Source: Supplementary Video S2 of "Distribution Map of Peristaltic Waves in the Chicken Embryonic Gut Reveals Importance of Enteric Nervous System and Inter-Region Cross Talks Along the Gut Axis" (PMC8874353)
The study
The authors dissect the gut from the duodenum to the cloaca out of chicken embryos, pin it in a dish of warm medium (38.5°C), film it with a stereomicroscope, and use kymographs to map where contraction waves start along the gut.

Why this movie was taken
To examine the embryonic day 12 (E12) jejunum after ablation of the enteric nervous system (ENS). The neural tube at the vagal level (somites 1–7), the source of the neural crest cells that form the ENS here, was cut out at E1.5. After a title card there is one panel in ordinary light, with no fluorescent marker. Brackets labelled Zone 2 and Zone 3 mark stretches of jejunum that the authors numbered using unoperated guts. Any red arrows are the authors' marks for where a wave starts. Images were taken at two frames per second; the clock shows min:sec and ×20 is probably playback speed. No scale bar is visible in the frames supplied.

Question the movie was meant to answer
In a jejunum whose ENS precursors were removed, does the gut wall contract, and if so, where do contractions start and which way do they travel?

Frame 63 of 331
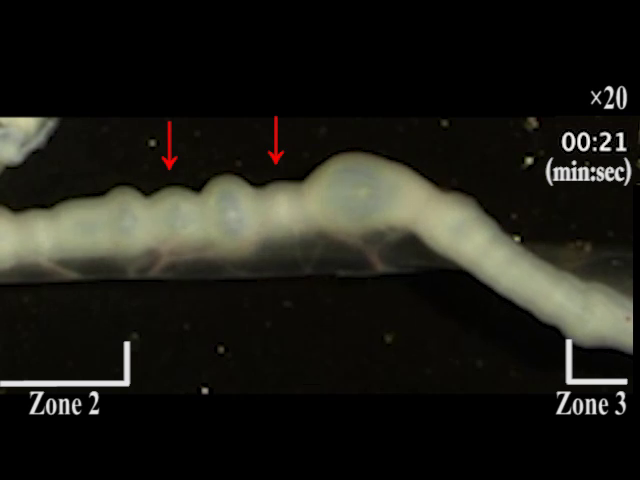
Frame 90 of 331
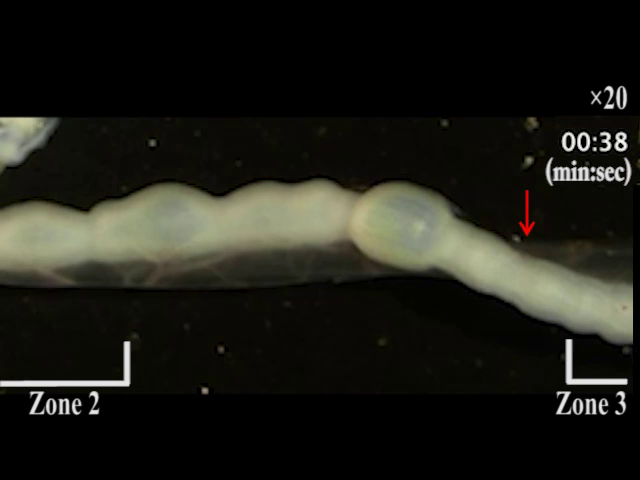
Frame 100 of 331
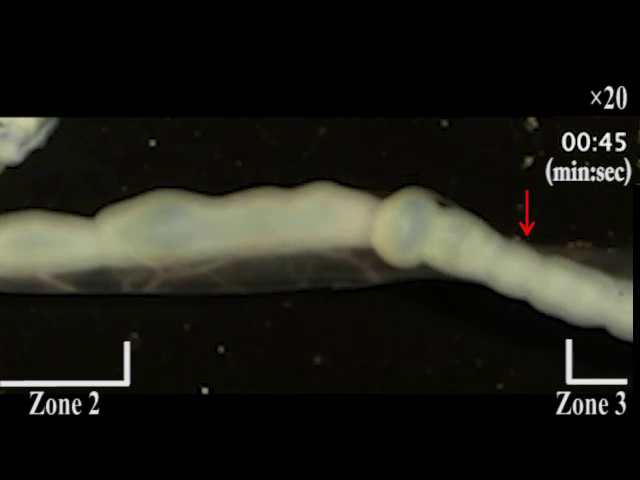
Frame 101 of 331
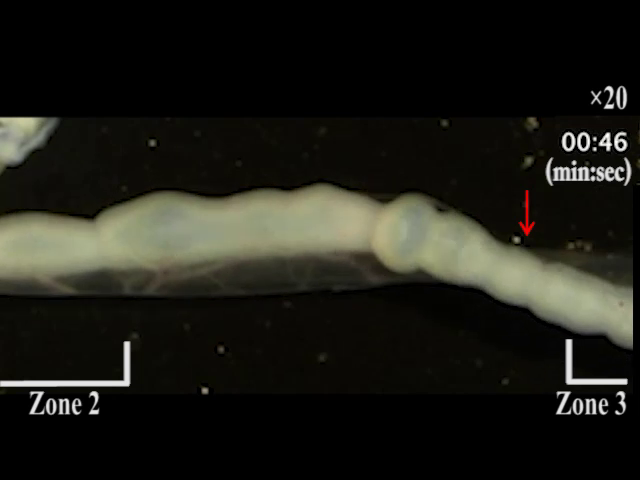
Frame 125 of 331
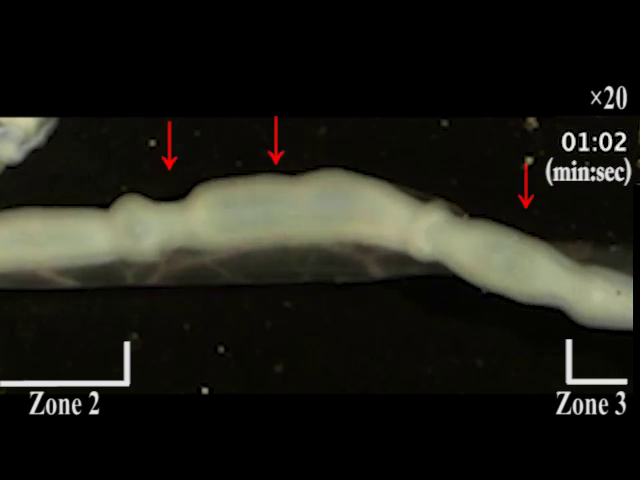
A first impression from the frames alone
Separate origins fire within seconds of each other, too fast for the visible contraction front to link them. Neighbouring sites contract about 3–4 s apart at 00:07/00:10, again at 00:59/01:03 in the same order, and a closer pair does so at about 01:27–01:30, when the site inside Zone 2 may also fire. The gut between each pair is still wide when the second ring appears, and visible fronts take roughly 20 s or more to cover one gut width, so the first ring's narrowing has not carried the signal. Possible links are a lumen pressure or stretch pulse from the first squeeze, fast electrical coupling that contracts muscle only at sensitive spots, a common rhythm, or an outside perturbation such as heater cycling or movement of the medium. Chance is also possible with so few events. Near-simultaneous starts without the normal ENS would suggest coordination that isn't neural, if neuron loss is confirmed.

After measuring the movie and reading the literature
Nearby gut squeezes twice start almost together
In one embryonic chick gut stripped of most of its nerve cells, two nearby places twice began squeezing about four seconds apart, too fast for the first visible squeeze to have travelled to the second, but two gut sites keeping separate rhythms could do this by coincidence.

First, the limits: the claim rests on two clean events in one gut, and the tests that would show a cause (opening the lumen, cutting between sites, calcium imaging, recording bath temperature) cannot be run on these files.

With most of its enteric nervous system removed, the E12 chick jejunum still squeezes in rings that start at a point and spread both ways. The first reader saw neighbouring points start within seconds. Two of three reported pairs hold up: half-narrowing at 6.7 and 10.7 s, then at 60.7 and 64.7 s, at sites about 1.7 gut widths apart. Fronts move 5-7 px/s and would need 16-22 s to cross. In the second pair the gut between swells while the first ring closes. So the visible front did not link these two pairs. The third pair is shallow, in already narrow gut, and Zone 2 starts about 8 s after the second pair begins.

Whether the sites are coordinated is unsettled. The two pairs recur after the same 54 s, so two separate rhythms once close in phase would repeat the lag; simulated independent rhythms repeat a close pair in 20-25% of runs. The paper's ten-minute origin map of this specimen gives 6 close pairs against 6.1 expected, though that reading is coarse and detects half coupling only about 60% of the time. In a TTX-treated gut, two neighbouring origins drift from about 1 to 20 s apart.

Against coincidence, hand-read starts in this movie show more close neighbouring pairs than shifting predicts: 6 against 2.45 (p=0.021), falling to 4 against 1.52 (p=0.054) without the doubtful cluster. The window was chosen after seeing the events. My uniform refractory-muscle simulation also failed to repeat the same pair, so lasting local rhythms or coupling are needed.

Pressure is visibly transmitted: the second site swells 5% before it fires in pair 2. It does not swell before pair 1, and widespread swellings are followed by starts no more than chance (3 of 16 against 4.6).

The source maps these origins in Fig 4C without discussing lags. The nearest paper I opened, a commentary on it, explains several nerve-free origins by refractory muscle; organoid work shows muscle-mediated synchrony. What remains is a measured lag in two pairs. I favour coincidence of local rhythms at about 60%, with stretch or electrical coupling open.

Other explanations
1. Lumen pressure or stretch triggers or advances the second site (~18%). FOR: before pair 2's second ring, x=280 swells 5.2% and x=225 10.5%; the in-movie excess of close pairs. AGAINST: before pair 1, x=280 does not swell (-2.7%; 1 of 2 events); the most swollen place does not fire; only 3 of 16 widespread swellings are followed by a start in 2-6 s, 4.6 expected. A test with the lumen opened cannot be run here.
2. Silent fast electrical or calcium conduction with patchy contraction, or coupling of the two rhythms (~14%). FOR: same lag and order twice; would need ~27 px/s. AGAINST: each site sends ordinary two-way fronts that meet; no excess in Fig 4C; TTX pair drifts. Needs calcium imaging or gap-junction block.
3. Residual nerve cells (~5%). Tuj1 after filming shows 'no or little' ENS, not zero. OPWs also persist in TTX.
4. Bath, heater or handling artefact (~3%). Background still, and not the whole field starts together; bath temperature not recorded.

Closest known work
Nearest, opened: PMC9465477, a commentary on this paper modelling nerve-free nucleation with a refractory period; same: many recurrent origins and annihilating waves without nerves; differs: no neighbour lags. What is left as new is only the measured 4.0-s lag in two pairs of one ablated gut.
PMC5319669 (opened passages): many nucleation sites and wave annihilation in E9 chick midgut; younger, no lags in the passages read.
PMC12373395 (opened passages): chick hindgut muscle organoids synchronise through smooth muscle, possible mechanical feedback; organoids rather than sites along one gut.
PMC11903454 (opened passages): passing waves suppress latent rhythms in caeca.
PMC10245550 (opened passages): hindgut waves trigger cloacal contraction; different region.
PMC11458798 and PMC4199482 (search abstracts only): gap-junction-dependent calcium waves in mouse gut; pressure-and-stretch recruitment of uterine regions.

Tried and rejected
Drift (none). Pressure as a general trigger (3 of 16 swellings followed, 4.6 expected). Uniform stochastic-refractory model as a full explanation (fails to repeat the pair). Synchrony tests disagree: movie adjacent-site excess p=0.021, or 0.054 without the doubtful cluster; Fig 4C no excess, p=0.61-0.75. The lower gut edge is partly confused with mesentery, so the upper edge was used as a check. Video1 and Video4 cannot give neighbour lags.

